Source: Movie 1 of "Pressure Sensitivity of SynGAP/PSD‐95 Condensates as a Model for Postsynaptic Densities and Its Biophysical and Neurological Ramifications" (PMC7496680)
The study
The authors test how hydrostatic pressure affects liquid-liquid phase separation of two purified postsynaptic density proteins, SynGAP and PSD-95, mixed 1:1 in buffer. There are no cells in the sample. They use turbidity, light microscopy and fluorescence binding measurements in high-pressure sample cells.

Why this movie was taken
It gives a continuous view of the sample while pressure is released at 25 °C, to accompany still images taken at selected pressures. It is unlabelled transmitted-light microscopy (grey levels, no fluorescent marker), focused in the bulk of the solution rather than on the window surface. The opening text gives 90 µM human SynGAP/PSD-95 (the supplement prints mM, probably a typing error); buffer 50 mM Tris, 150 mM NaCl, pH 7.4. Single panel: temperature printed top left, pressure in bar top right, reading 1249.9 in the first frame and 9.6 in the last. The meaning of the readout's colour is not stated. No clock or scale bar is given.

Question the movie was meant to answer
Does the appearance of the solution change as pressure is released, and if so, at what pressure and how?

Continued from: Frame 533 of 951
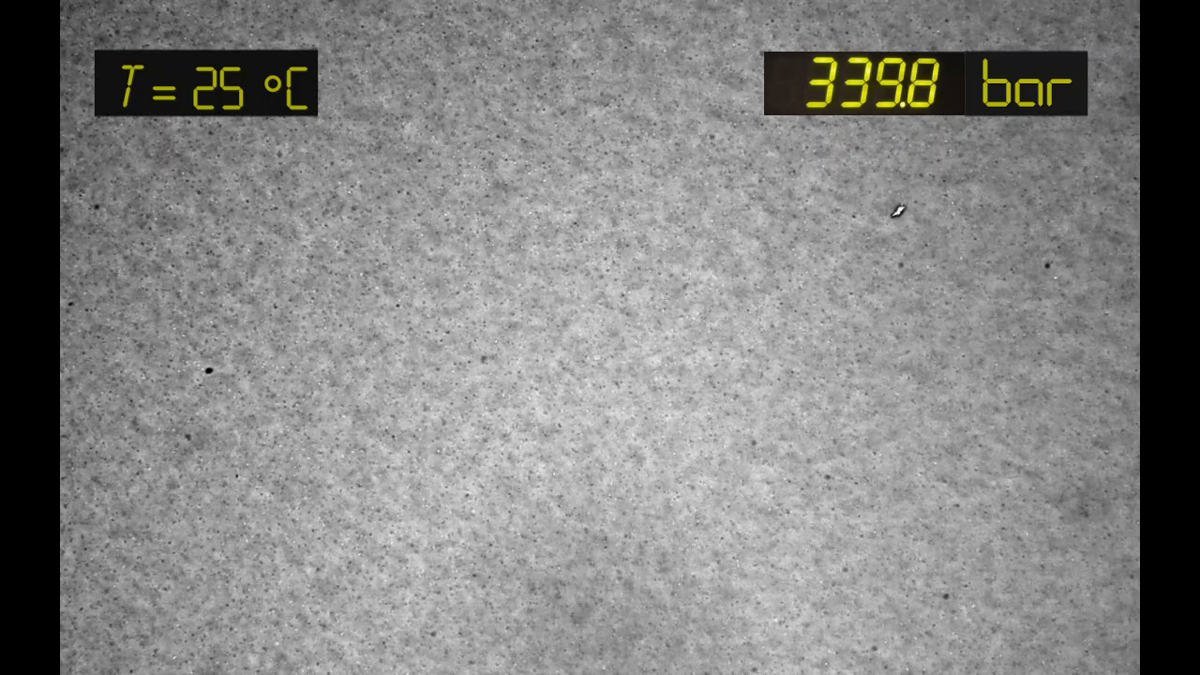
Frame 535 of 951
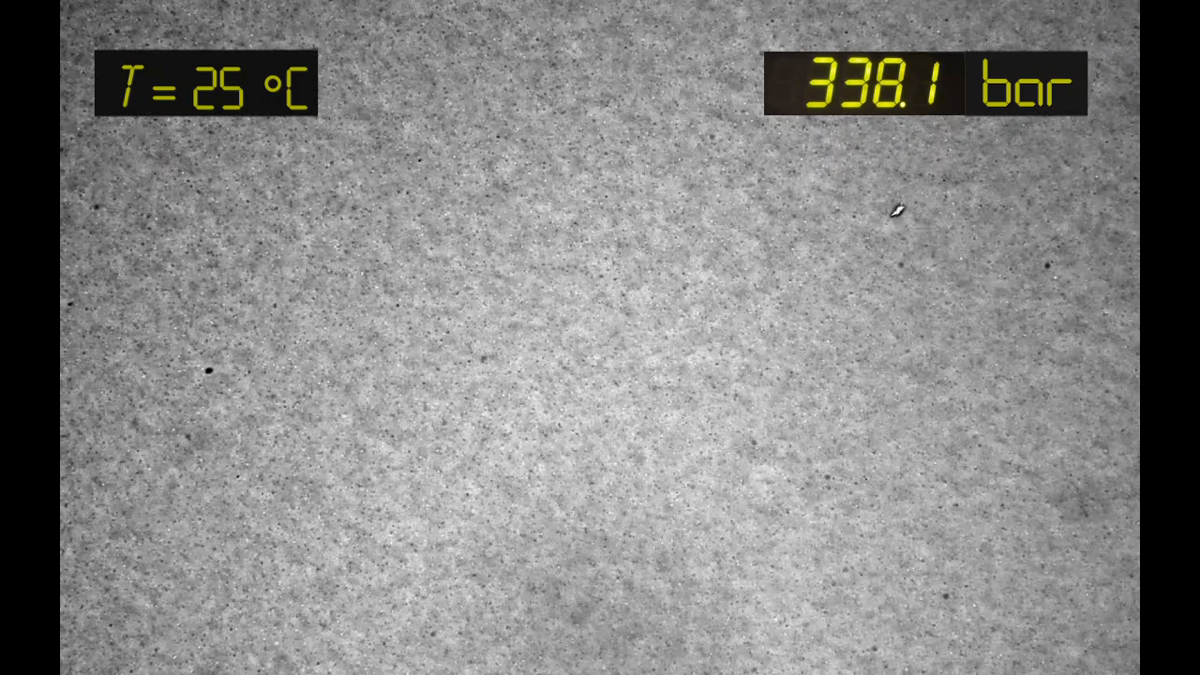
SynGAP and PSD-95 hold their probable droplet population through this 1.7 bar release, with no clear further step. Dark and bright points still pepper the whole bulk at 338.1 bar, at about the same density and contrast, and the solution transmits about as much light as before. Condensate is therefore not building fast enough to show over so small a pressure drop.

Most dark points, including many faint ones, can be matched between the two moments without any shared shift. That supports real bodies rather than redrawn compression texture, and shows that they wander little over this interval, though a few matched points could be deposits on the window. The unmatched ones are probably smaller or out of focus.

No point visibly enlarges, rounds up or fuses, so the condensate's liquid nature remains untested, and the rod is essentially unchanged.

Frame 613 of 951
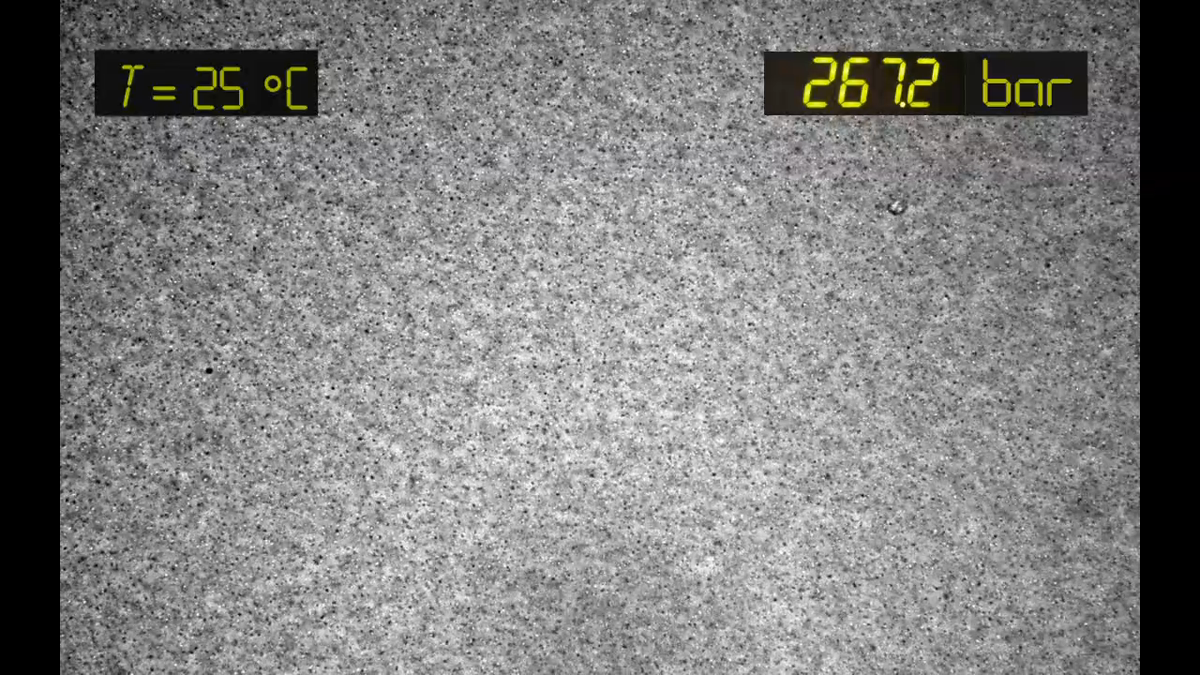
SynGAP and PSD-95 keep moving into the condensed phase, and by 267.2 bar the droplet population is unmistakable: dark and bright points crowd the whole bulk, far denser and crisper than at 338.1 bar. The build-up is gradual to about 293 bar, then steepens by 280.4 bar although pressure falls at a similar pace per frame. Growth may speed up there as droplets pass the size that scatters strongly, but the field also dims slightly then, so an exposure or compression change could exaggerate the step.

The dark points become about twice as deep in contrast, yet their apparent width hardly changes. Bodies near the resolution limit behave this way: a droplet taking up protein bends more light before it looks any wider. New droplets and the growth of existing ones probably both contribute. No fusion is visible, so coalescence remains unshown.

The rod foreshortens into a compact, bright-centred body without clear shrinkage into solution, probably by tilting or defocusing. Former landmark specks are now hard to tell from droplets.

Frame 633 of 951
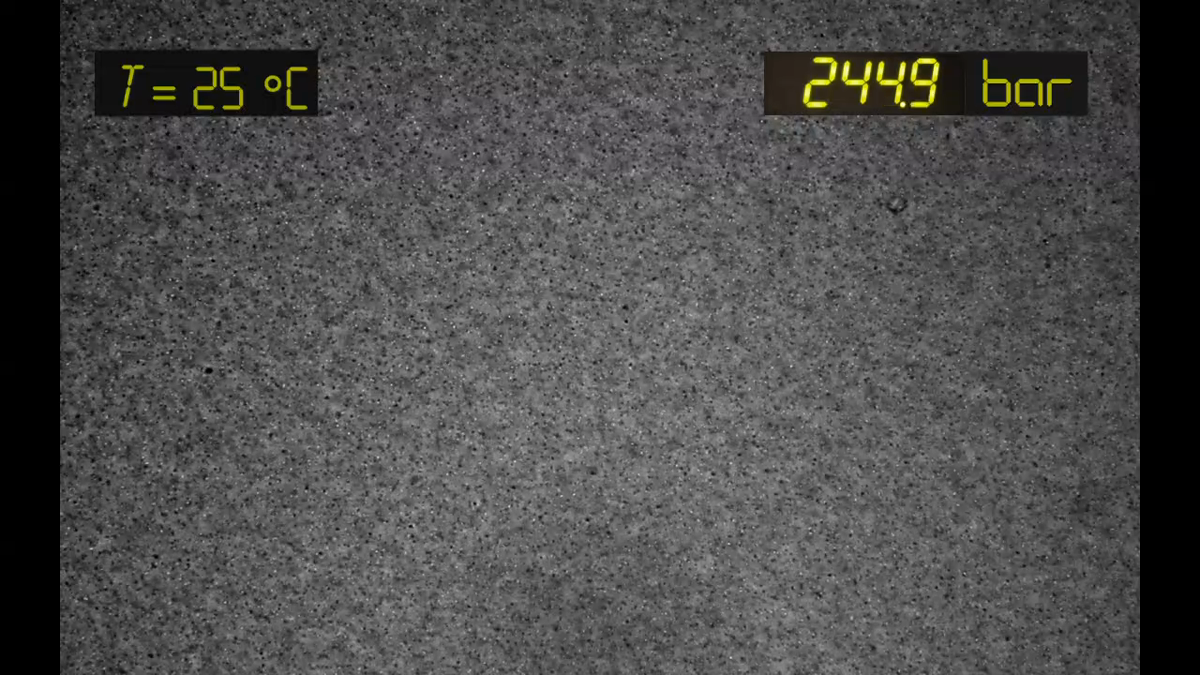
SynGAP and PSD-95 remain phase-separated, with no clear further step in condensation between 267.2 and 244.9 bar. Dark and bright points still crowd the whole bulk at similar density and size, so the droplets persist as pressure eases.

The solution's transmitted light drops sharply by 262.6 bar, then partly recovers from about 255 bar. Rising turbidity should dim it progressively, and a sudden burst of condensation should leave a visibly denser or larger population. Neither appears, so a lamp or exposure change probably dominates. Some real scattering loss could be hidden beneath it. Coarsening into fewer, larger droplets could also clear the solution, but no fusion or enlargement is visible here.

The softer grain at 244.9 bar therefore does not show that the proteins are remixing. The rod-derived body loses its bright centre and becomes a faint dark ring while barely moving, probably through changed lighting or focus rather than dissolution.

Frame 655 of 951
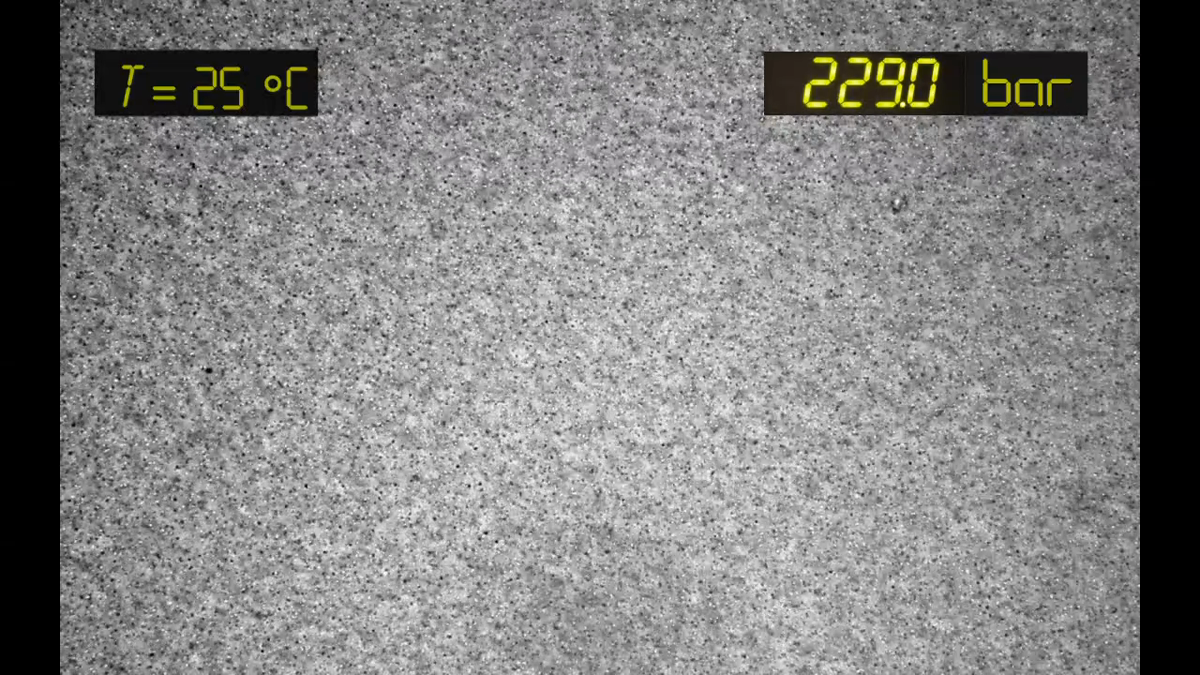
SynGAP and PSD-95 stay phase-separated as pressure eases from 244.9 to 229.0 bar, with no clear step toward either remixing or further condensation. The solution brightens steadily across the whole field, fastest below about 236 bar. If droplets were dissolving, the dark and bright points should thin out or fade, yet they remain just as crowded and stand out more sharply in the stronger light. A lamp or exposure change therefore probably dominates, which supports reading the earlier dimming the same way. In this movie, the droplet population is a better guide to the phase state than overall brightness.

Coarsening could also let more light through, by gathering protein into fewer, larger bodies, but no fusion or clear loss of small points is visible. Bright points look more prominent, though lighting alone could do that. The rod-derived body regains its bright centre almost in place, so its earlier fading was not dissolution.

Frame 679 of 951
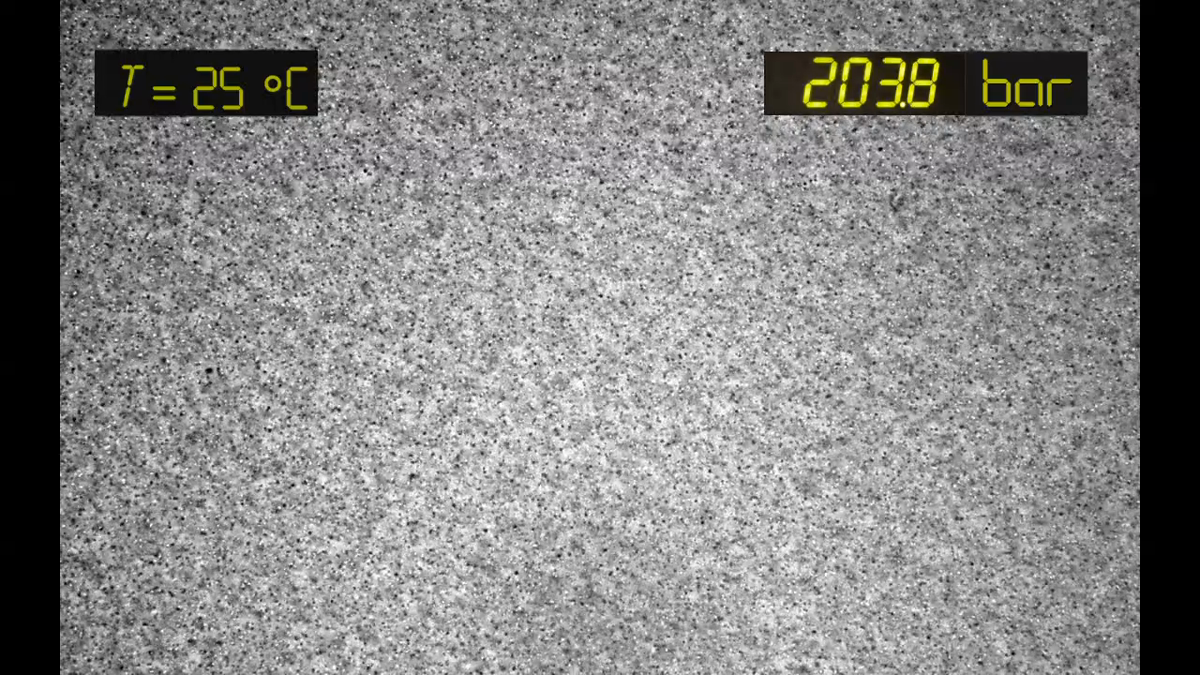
SynGAP and PSD-95 probably keep feeding the condensed phase as pressure eases from 229.0 to 203.8 bar. Dark points become gradually darker, many look slightly larger, and bright points stand out between them, giving the bulk a coarser grain. The change builds steadily with no sudden step, as expected if each pressure drop lowers the protein concentration that can stay dissolved and the excess joins existing droplets.

Overall brightness rises only slightly, so lighting alone is a less likely cause than before, though stronger contrast can still make small bodies look bigger. Growth could come from protein uptake, from fusion, or from small droplets losing material to larger ones. No fusion is visible and small points remain abundant, so uptake seems the simplest guess.

The rod-derived body again loses its bright centre and becomes a dark crescent almost in place. Tilt, defocus or droplets passing in front of it could explain this better than dissolution, given that its centre returned last time.

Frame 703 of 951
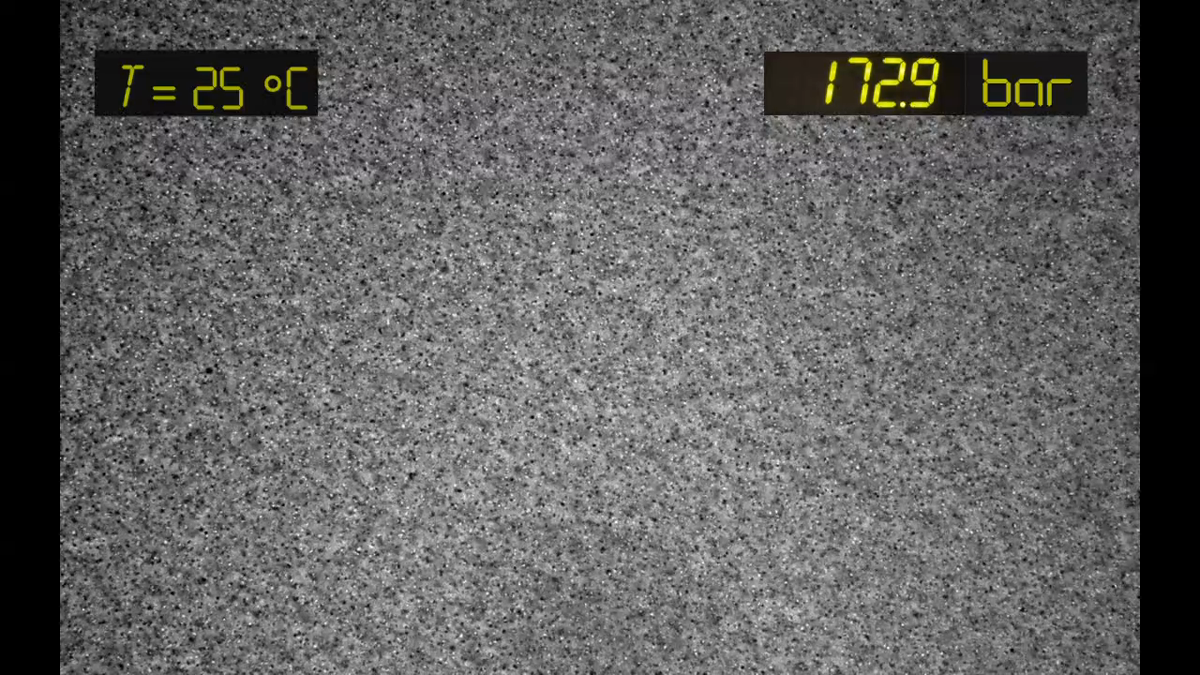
SynGAP and PSD-95 remain phase-separated as pressure eases from 203.8 to 172.9 bar, with at most slow further growth of the condensate. The solution darkens abruptly by 198.9 bar, then stays nearly level over the next 26 bar, while the droplet population shows no matching jump. Condensation that tracks pressure should dim it progressively, so a lamp or exposure change again probably dominates.

Bright points become crisper and seem more numerous between the dark ones. Droplets richer in protein than their surroundings can act as tiny lenses, looking bright or dark according to their depth, so slightly larger droplets would focus light more strongly. The darker background also makes bright points stand out, so growth here is a guess. No fusion is visible, and small points remain abundant.

The rod-derived body shrinks from a crescent to a faint dark patch that is hard to tell from the droplets around it. Defocus or masking by the droplets is likelier than dissolution, but its fate can no longer be followed reliably.

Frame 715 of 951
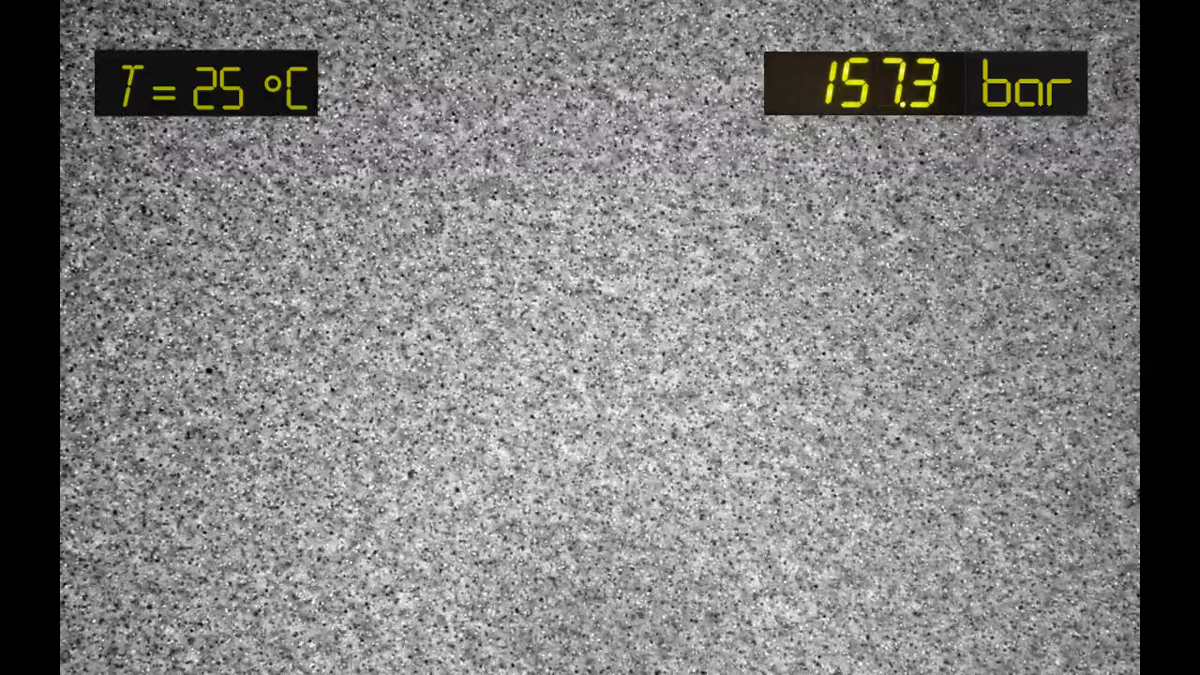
SynGAP and PSD-95 remain phase-separated as pressure eases from 172.9 to 157.3 bar, with no clear further step in condensation. The solution brightens in stages across the whole field, reversing the darkening seen near 199 bar, while the droplet population stays crowded. Lower turbidity from remixing should thin out the dark and bright points, and it does not, so lamp or exposure probably dominates again. The reversal also strengthens the view that the earlier darkening was not a burst of condensation.

The faintest dark points look a little less distinct between the crisp ones. Small droplets losing protein to larger ones could do this, but the brighter background could hide them just as well, and no fusion or clear enlargement is visible. Most dark points can still be matched across the interval once a very slight shared drift is allowed for; about half of the faintest cannot, as expected if smaller droplets diffuse faster. The population is therefore mobile but slow, while one strong dark speck holds its place and is more likely a deposit than condensate.

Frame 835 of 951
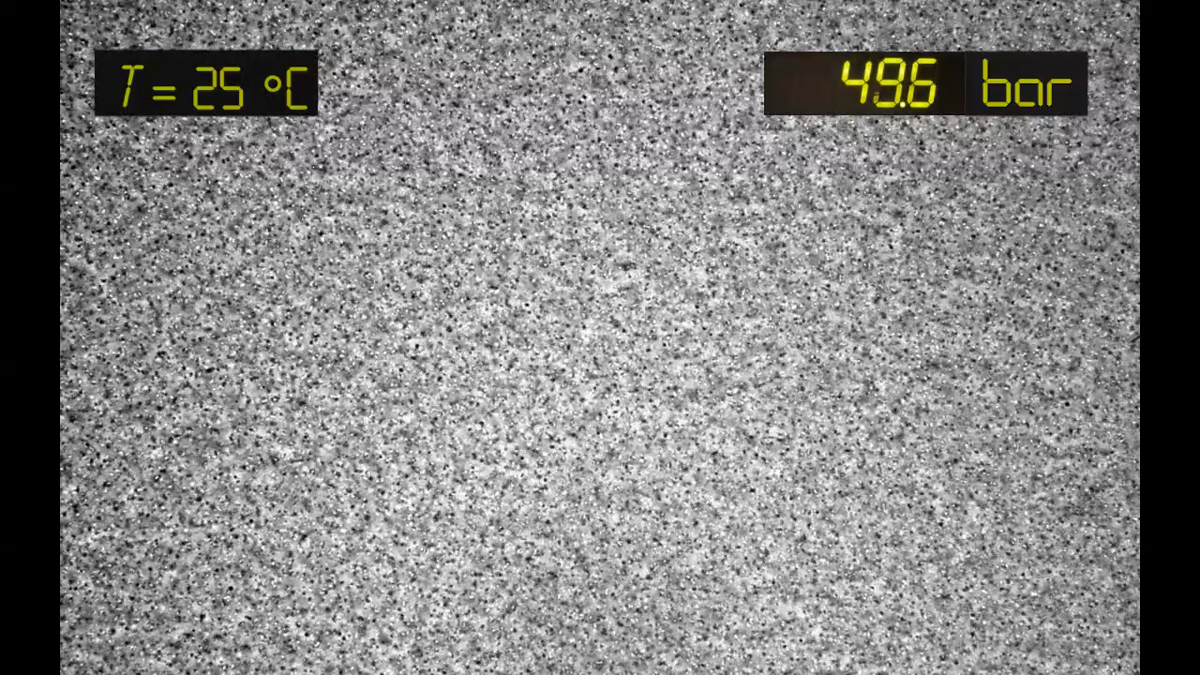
SynGAP and PSD-95 are probably still gathering into larger condensates as pressure falls from 157.3 to 49.6 bar. Dark points become bolder and on average slightly wider, by several per cent, while their number hardly changes; crisp bright points and blurred grey bodies lie between them, so the bulk gains a coarser grain. The field's brightness varies by only a few per cent, so lighting is unlikely to explain this.

Lower pressure should keep pulling protein from the dilute phase into existing droplets. Fusion, or transfer of protein from small droplets to large ones, could add to this. Pressure falls about half as fast per frame below 86 bar, so if frames are evenly timed, ageing also has longer to act and cannot be separated from pressure. No fusion is resolved.

This range matches seawater depths of roughly 1.5 to 0.5 km, so in this purified mixture condensate persists at pressures that deep-living animals experience.

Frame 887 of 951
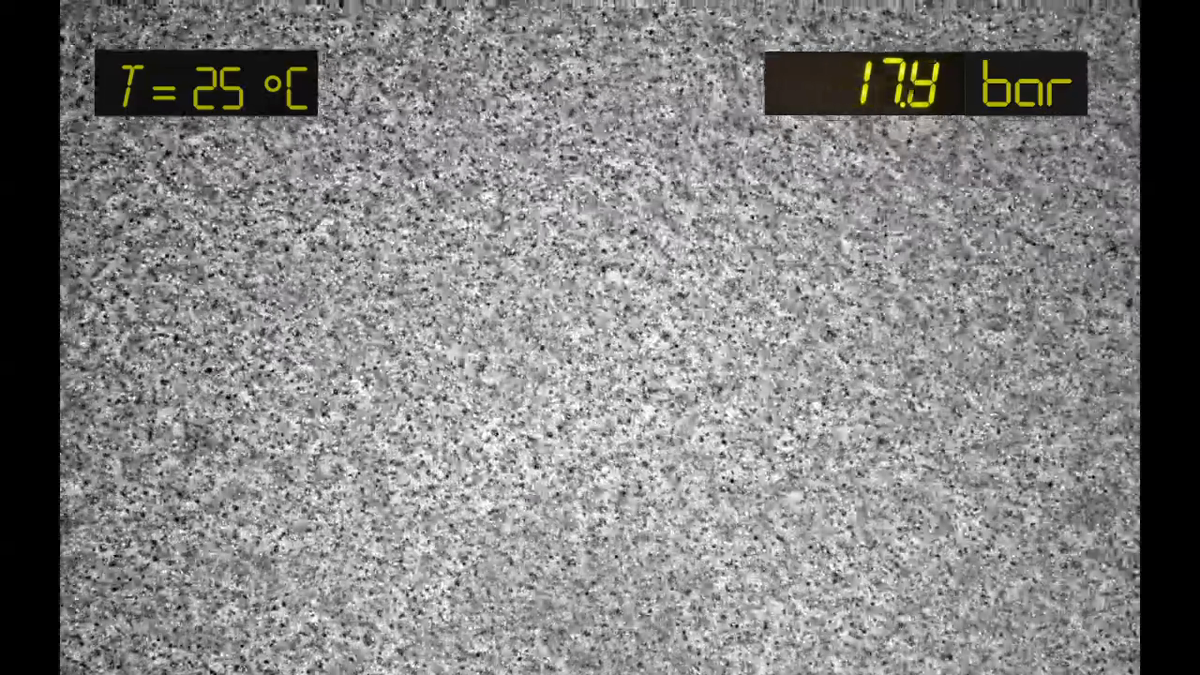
SynGAP and PSD-95 remain phase-separated as pressure eases from 49.6 to 17.8 bar, with no clear further growth of the condensate. Down to 22.7 bar the droplets stay equally crowded and similar in size, and barely move from frame to frame. A plateau is plausible: pressure changes the balance between phases by pressure times volume change, so for a volume change of around 100 mL/mol (a guess), this release would contribute only about a tenth of the thermal energy.

Just below 22.7 bar the suspension suddenly starts to flow. Droplets across the whole field shift together by several times their own apparent width, first one way and then back, while a strong fixed speck keeps its place. The fluid is therefore moving past the window, rather than the camera or stage moving. This shows that the droplets are suspended in the bulk, not stuck to the glass. Nothing in the movie reports the cause; a disturbance from handling the pressure line is a guess.

By 17.8 bar many dark and bright points look smeared. Motion, and video compression coping poorly with it, explain this better than remixing, because strong points survive throughout and the background between them does not clear. If so, sharp droplets should return as the flow slows. Fusion is still not resolved.

